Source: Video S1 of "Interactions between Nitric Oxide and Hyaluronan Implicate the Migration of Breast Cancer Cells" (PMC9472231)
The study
The authors examine how nitric oxide reacts with the matrix polymer hyaluronan (HA), and test what each does to attachment, intracellular nitric oxide and migration of triple-negative breast cancer cell lines.

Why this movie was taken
It is one condition of a wound healing assay without a chemoattractant gradient. MDA-MB-231 cells were grown overnight in a 2-well silicone insert; removing it left a cell-free gap. This well is listed as treated with 300 µM DETA-NO only, a slow nitric oxide donor, in serum-free RPMI. Companion movies show DETA-NO plus HA, HA only, and no treatment. Single panel, apparently phase contrast, no fluorescent marker; IncuCyte live-cell imaging about every 1 h. The printed clock runs from 0 to 24 h. Scale bar 800 µm; printed field 2.74 x 2.42 mm.

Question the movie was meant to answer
Does the cell-free gap change over 24 h with the nitric oxide donor alone, and if so how and when?

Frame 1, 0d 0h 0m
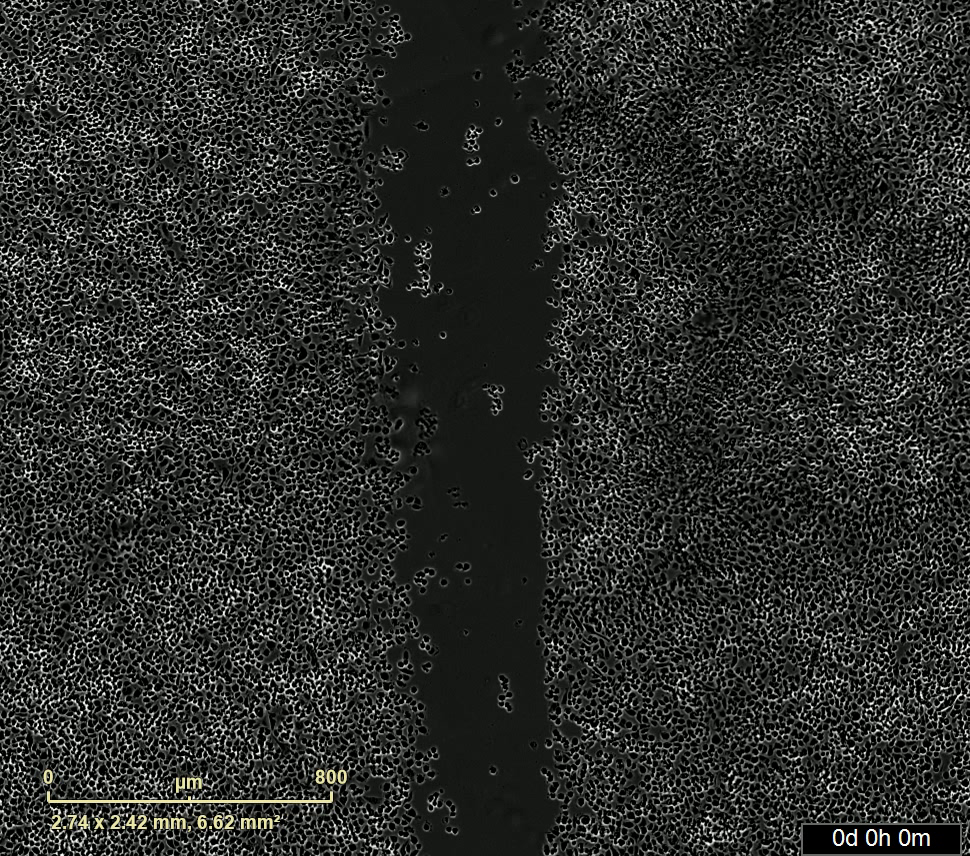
Two dense sheets of MDA-MB-231 cells face each other across a strip of bare substrate, and the movie asks whether they can move into it while exposed to nitric oxide. These triple-negative cells are mesenchymal-like. In other work they have little E-cadherin and tend to crawl as loosely connected individuals, using actin-driven protrusions, integrin adhesion and rear contraction. Free space alone can bias them outward, since crowded neighbours block movement backward. Serum-free medium should limit division, so early closure would mainly report motility.

DETA-NO, if this is the listed well, releases nitric oxide over many hours. Nitric oxide has dose-dependent effects: lower levels can promote migration through signalling, while higher levels can inhibit respiration, nitrosylate proteins, and slow or kill cells.

At time zero the gap is open, roughly 320 to 480 µm wide and narrowest at the lower end. Both sheets are nearly confluent, and the close-up shows tightly packed, compact cells with only small openings between them. The margins are ragged, with many rounded cells and no obvious broad protrusions toward the gap, so directed invasion has not visibly begun. Single cells and small clumps already sit inside the gap, probably dislodged when the insert was removed; if attached, they could contribute to later filling.

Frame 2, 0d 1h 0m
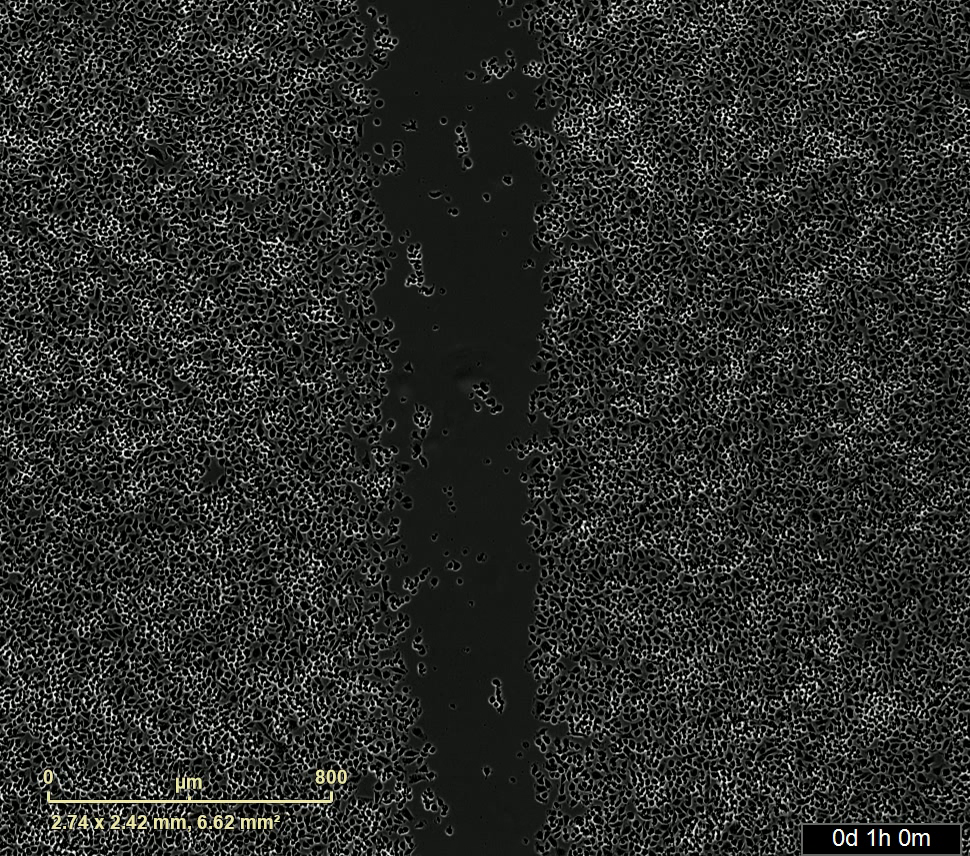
Over the first hour the two sheets stay roughly where they were, and the gap remains open at nearly its original width. Both margins and the cells between them move together by about 25 µm, which is a shift of the field rather than migration. After allowing for it, a few edge cells sit slightly farther into the gap, but not enough to count as an advancing front. This fits cells that have lost their neighbours on one side but have not yet built sustained, polarised protrusions.

Most isolated clumps keep their places relative to one another, so they are probably attached rather than floating, supporting the idea that they could help fill the gap. Some of their cells have rearranged or become less round, suggesting early spreading. The far sheet looks more even and its cells sharper, but focus probably contributes. No widespread rounding or detachment is visible, so there is no sign of acute toxicity; the donor has probably released only a small part of its nitric oxide.

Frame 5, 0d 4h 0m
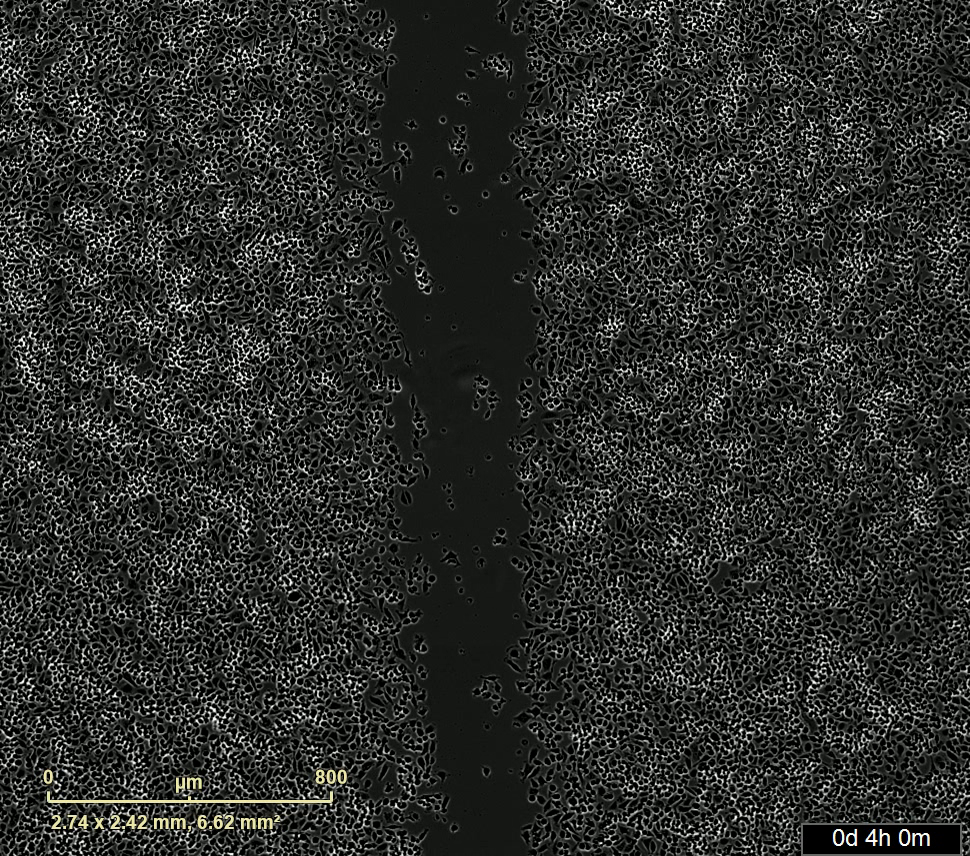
The edge cells have started to spread and crawl, and the gap is already closing from both sides. Rounded cells at the margins have become flatter and spindle-shaped by 3 to 4 h, which suggests actin protrusions gaining adhesion on bare substrate. The mean clear width has fallen by roughly 50 to 60 µm since 1 h, about 15%, and by similar amounts in the upper and lower halves. Some of that is probably spreading, and some is spread seed cells covering bare substrate, rather than net migration of the sheets.

Isolated clumps take part too: several loosen or stretch into elongated cells while staying roughly in place, and the near sheet is approaching two of them. This strengthens the view that they are attached and living.

Behind the margins, compact clusters increasingly alternate with patches of flatter, elongated cells, so the sheet is rearranging internally; probably cells pull on and slide past weakly attached neighbours. Widespread death is still not visible. In the companion well listed as untreated, the gap does not measurably narrow over these hours, so these cells are not held back; with one well each and treatments matched by file order, that is a hint of stimulation, not proof.

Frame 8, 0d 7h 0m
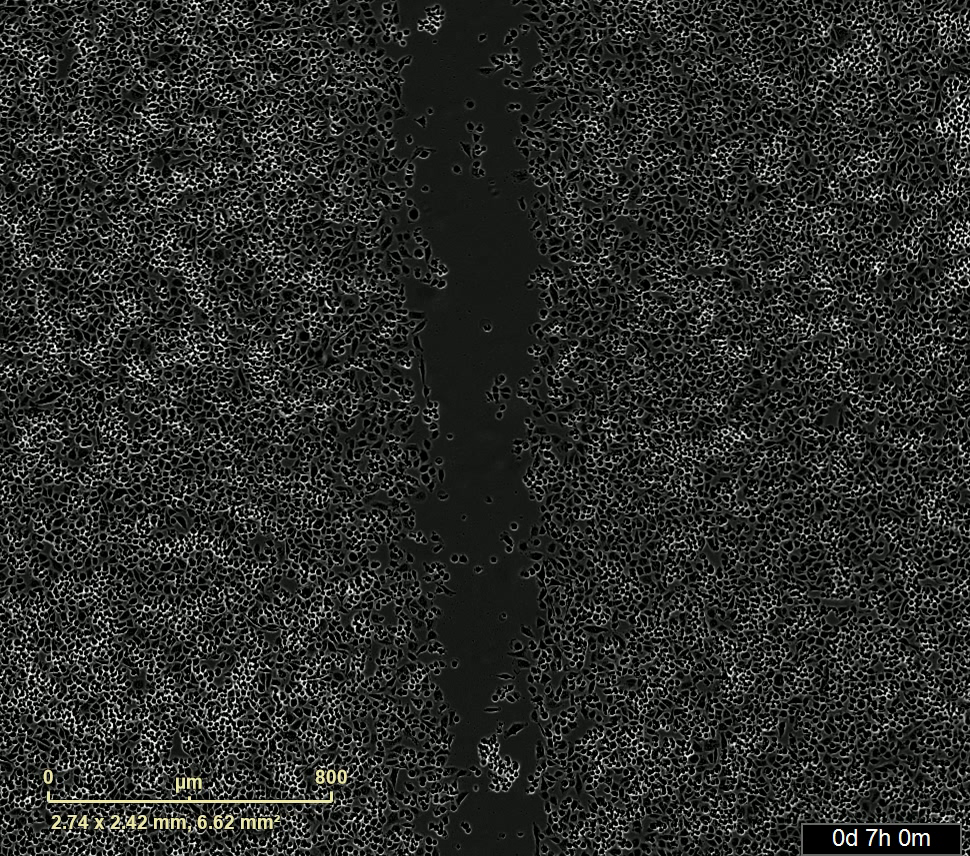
The edge cells keep advancing at about 14 µm of mean clear width per hour, so the gap has lost a further 40 µm or so since 4 h. In the last hour margins and gap clumps also shift together by about 35 µm, which is movement of the field, not of cells. Spindle-shaped cells still lie at both margins, and the fronts stay ragged, as expected if loosely attached cells crawl out individually. The near sheet has caught up with the elongated chain beside it, so attached clumps are now being absorbed.

Two compact clumps appear in the gap only at 7 h, too abruptly for local growth or crawling. They are probably floating aggregates that settled when the plate was disturbed: companion wells shift at the same hour, and the one listed as untreated suddenly gains many such clumps. Settling is therefore not a response to the donor. The viability of these clumps is unknown, and they could exaggerate closure.

Some isolated cells that had spread look rounder, hinting at weakened adhesion, though the same disturbance or focus could contribute. The sheets remain continuous, so there is no clear widespread toxicity.

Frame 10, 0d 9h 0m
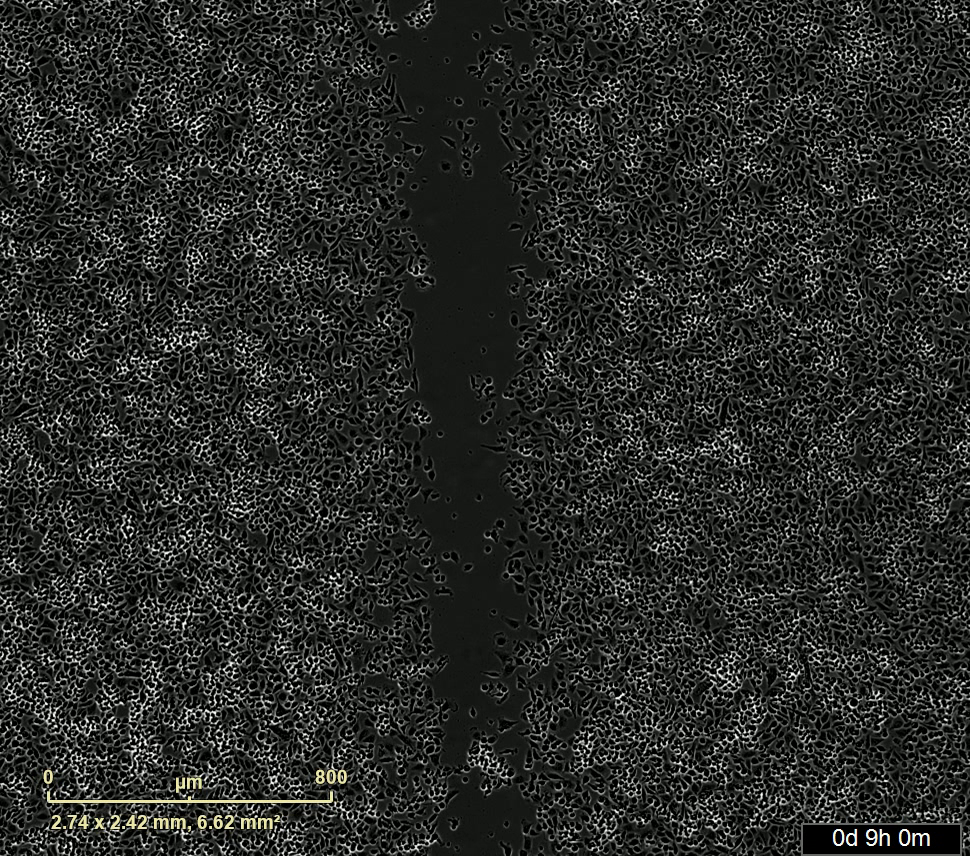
Edge cells are now more clearly crawling, and the gap keeps closing from both sides, by roughly 20 to 40 µm over two hours at mid-height and less in places. That is after discounting a shared shift of about 30 µm that also carries the gap clumps and nearly undoes the displacement seen at 7 h. More spindle-shaped cells project from both margins, with openings between them, so the border is loosening into individual migrants rather than advancing as a coherent sheet. Individual cells probably polarise and turn often, which would slow net closure.

Several isolated cells in the upper gap look elongated again, which weakens my earlier hint of lost adhesion at 7 h. The two clumps that appeared then keep their places relative to their neighbours, so they have probably settled and attached, though they have spread little. The lower one already forms a stepping stone: a short row of cells from one margin reaches it by 8 to 9 h, and cells of the other margin lie within about a cell's width.

Within the sheets, flat elongated cells increasingly separate compact clusters, consistent with continued internal rearrangement. At nine hours, presumably in the donor, cells remain motile without widespread detachment. The companion listed as untreated closes less over the same hours, so inhibition is not apparent.

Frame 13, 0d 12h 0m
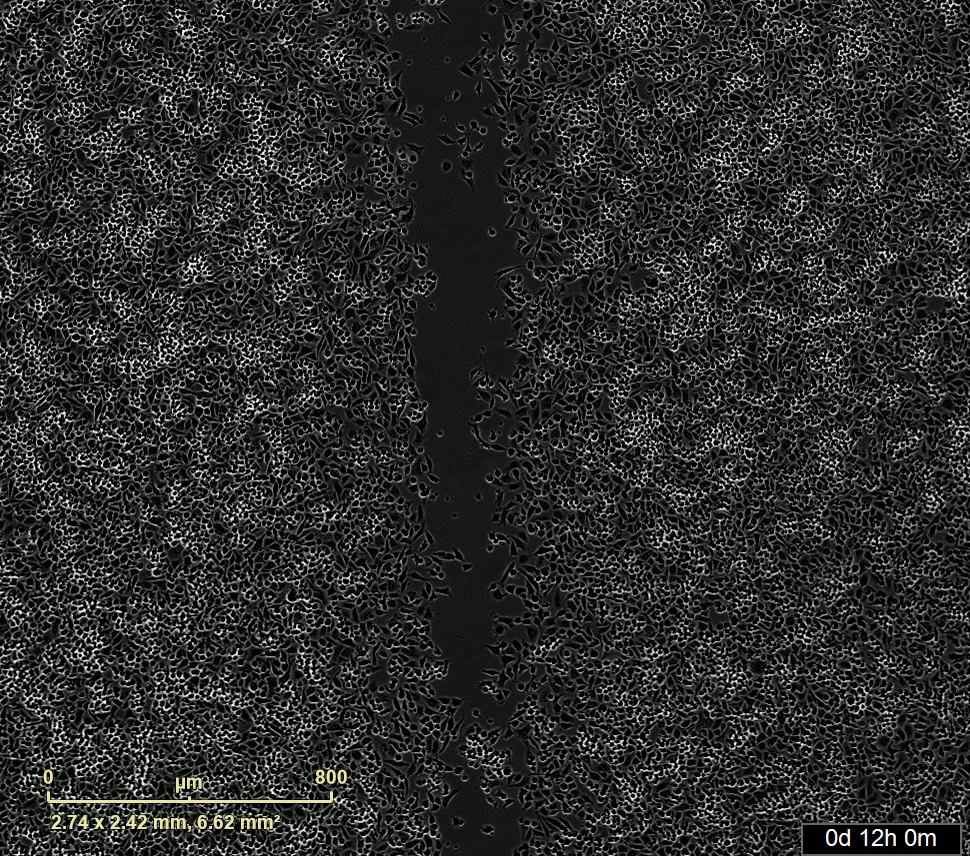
The cells keep crawling individually, and the gap is closing faster in some places than others. Small debris in the gap stays put, so this movement is real rather than a field shift. At mid-height, the sheet nearer the isolated cells has advanced and joined several of them, locally narrowing the gap by roughly 50 to 80 µm. The opposite margin there has barely moved. Higher up, most of the strip has narrowed by some 30 to 60 µm, but its widest spot is still nearly 290 µm across. Scattered seed cells therefore probably account for some of the apparent closure. Overall, the mean clear width is now about half of its starting value.

Lower down, elongated cells reach toward each other from both margins, leaving short breaks. Nearer the lower end, cells of one sheet touch the settled clump by 11 to 12 h and those of the other come within about a cell's width. The clump is still compact, but flat cells have begun to crawl out along its rim, so it is probably alive and attached.

Clusters within the sheets keep rearranging without widespread loss. DETA-NO has a half-life of about 20 hours at physiological pH and temperature, so substantial donor would probably remain. Motility clearly persists, and in other work 300 µM of this donor gave the highest migration of these cells through transwell membranes [PMC10580390].

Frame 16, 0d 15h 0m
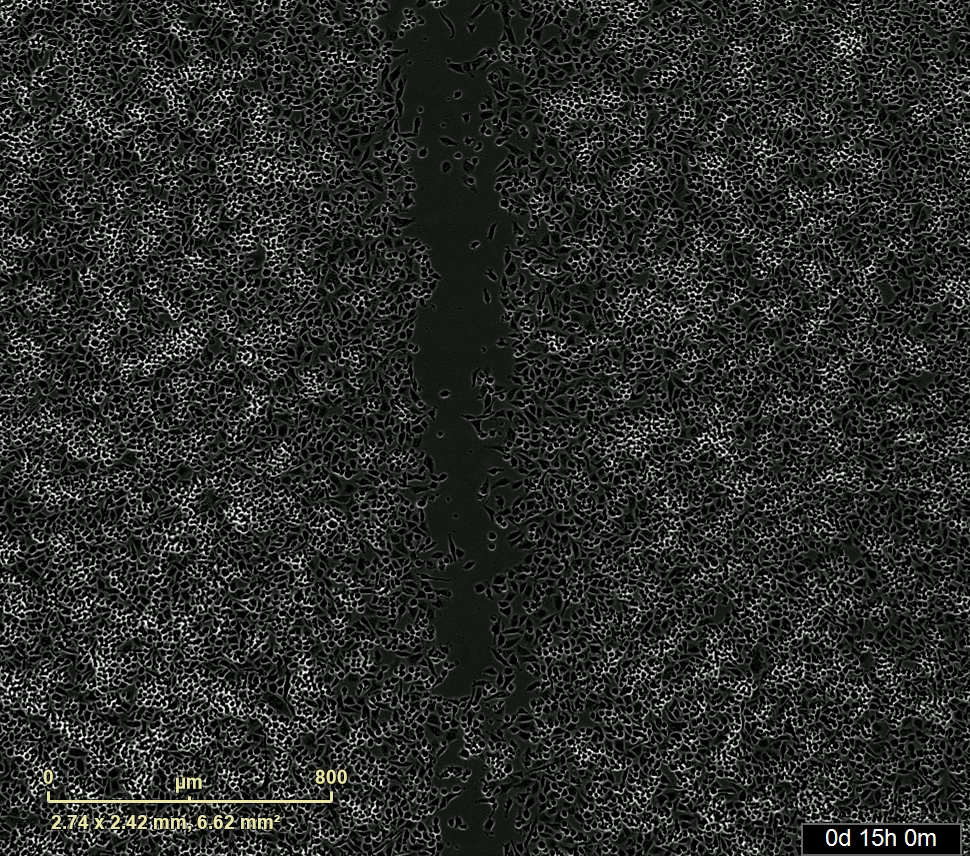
The cells have turned the loose contacts at the lower end into a bridge, while most of the open strip narrows little. The clump that settled at 7 h splits into two lobes at 13 h, and by 14 to 15 h cells from both margins are linked through it, with small gaps remaining. It is less compact now and merges with its neighbours, so its cells are probably viable and attached.

Elsewhere, individual motility does not add up to a steady advance, and closure has slowed to about half its earlier pace. In the upper-middle gap the opening remains roughly 270 µm wide, and at mid-height some cells that had joined the margin are spaced apart again, so part of the narrowing at 12 h was temporary. Weakly adhesive cells probably wander and turn instead of holding a coherent front. The upper isolated cells separate, and several look rounder, through turning, weaker adhesion or division; these frames cannot distinguish them. The sheets remain dense, without widespread detachment.

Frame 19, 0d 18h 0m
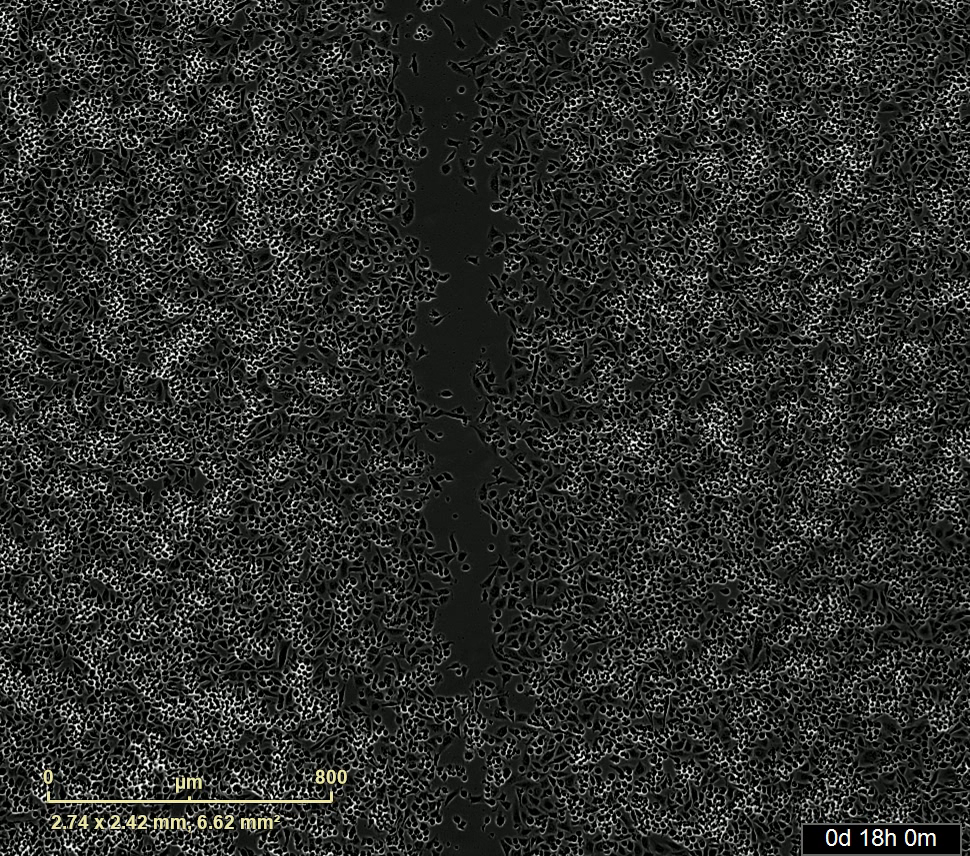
The cells now span the gap at a second place, at mid-height, where elongated cells from both margins form a thin, nearly continuous chain by 17 h that is still there at 18 h. The chain is only about one cell thick, so a few polarised migrants probably built it, without the front behind them advancing. At the lower end, the earlier near-bridge has filled in further around the former clump, though small openings remain.

Closure stays patchy. In the upper gap, edge cells have moved among the scattered cells and narrowed the open space, but between the bridges the strip has barely changed, still roughly 270 µm wide above the mid-height chain.

Small, sparse patches have opened within the sheets, next to compact clusters. Cells pulling on weakly attached neighbours could explain this; limited cell loss is also possible, but no widespread rounding or detachment is visible. Motility clearly persists, presumably with donor still present, yet it produces little net closure.

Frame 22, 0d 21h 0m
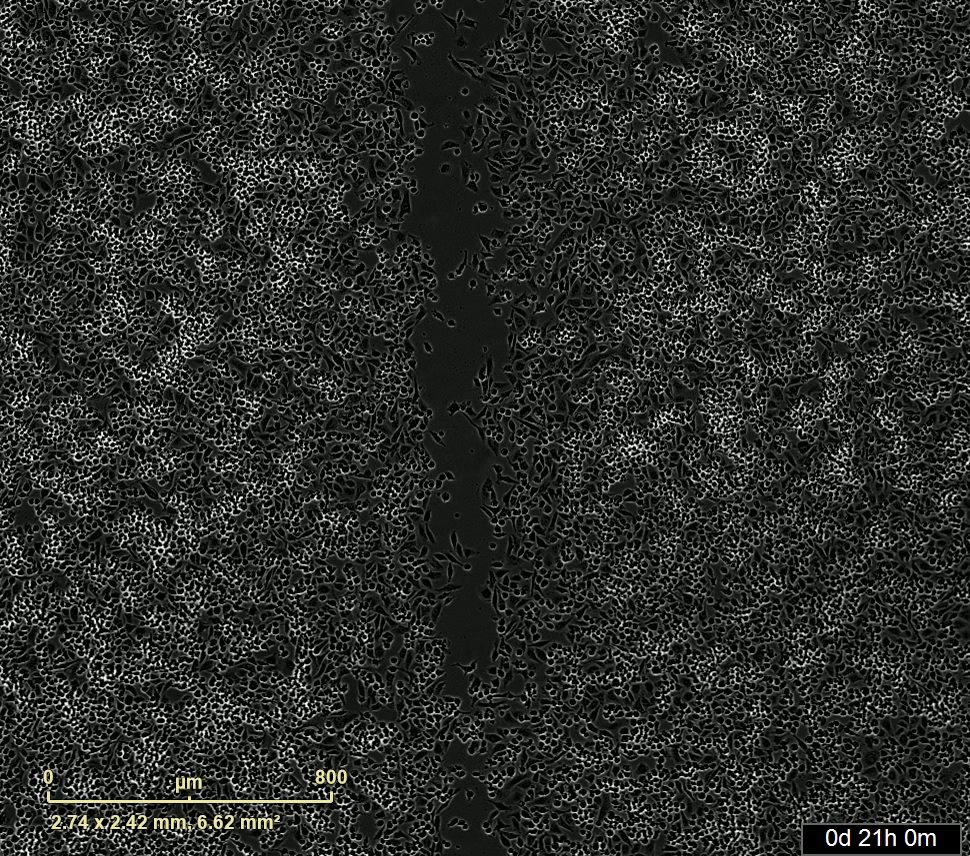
The cells keep closing the gap by making and losing thin links rather than by advancing as fronts. Debris in the gap stays put, so these are real movements. The one-cell chain at mid-height is still nearly intact at 19 h but has a break of about 45 µm by 21 h, its cells having drawn toward one margin, so it was not a stable bridge, as expected if weakly adhesive migrants keep crawling and turning. Meanwhile, cells above it gather between the margins by 20 h, nearly crossing there, and elongated cells below it leave only a short break. The lower-end bridge fills in further.

Between these points the strip has barely changed, still roughly 250 µm at its widest above the chain.

Sparse patches within the sheets shift: some fill with cells while others open. That favours rearrangement over progressive cell loss, though it does not exclude some death. Motility clearly persists at 21 h. The companion listed as untreated keeps a wider gap with few cells crossing its fronts, so slow late closure here need not mean that nitric oxide is limiting it.

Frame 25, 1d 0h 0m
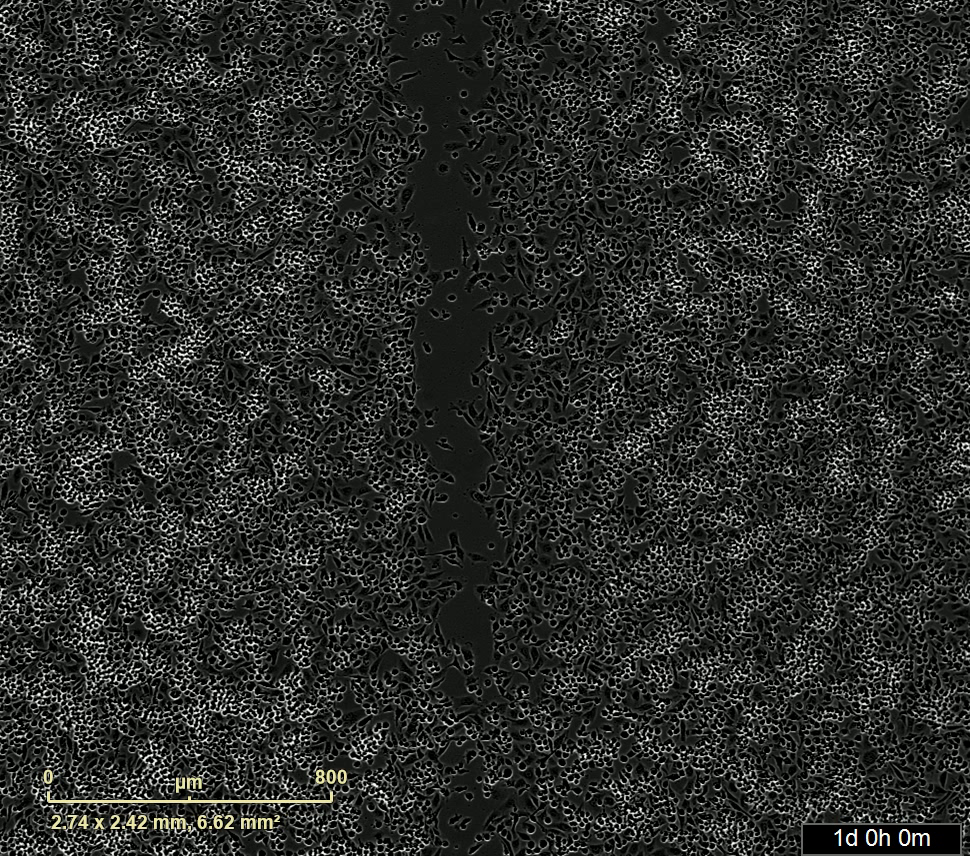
The cells end the day still crawling, but the gap remains partly open: they have narrowed and crossed it in places without sealing it. Just above the thin mid-height links, edge cells of the far sheet moved in and cut the opening from about 250 to 210 µm, while the opposite margin hardly moved. Higher up, cells again almost span the strip, and the lower-end bridge persists with small holes. The mid-height chain still has breaks, and some isolated cells barely move.

Within the sheets, new sparse patches open beside compact clusters from 22 h while an older one near the margin largely fills. This fits continued cell rearrangement, though local loss could add to it.

Above the lower-end bridge, the cell-free area has fallen to a little over a third of its starting value. Clear stretches between cells are now mostly about 50 to 165 µm across, with a few openings of 200 µm or more. So cells, presumably under a donor about half decayed, remain motile and largely attached. The companion listed as untreated still has about four fifths of its 1 h opening, so these cells were not slowed relative to it; one well each cannot prove that nitric oxide sped them up.

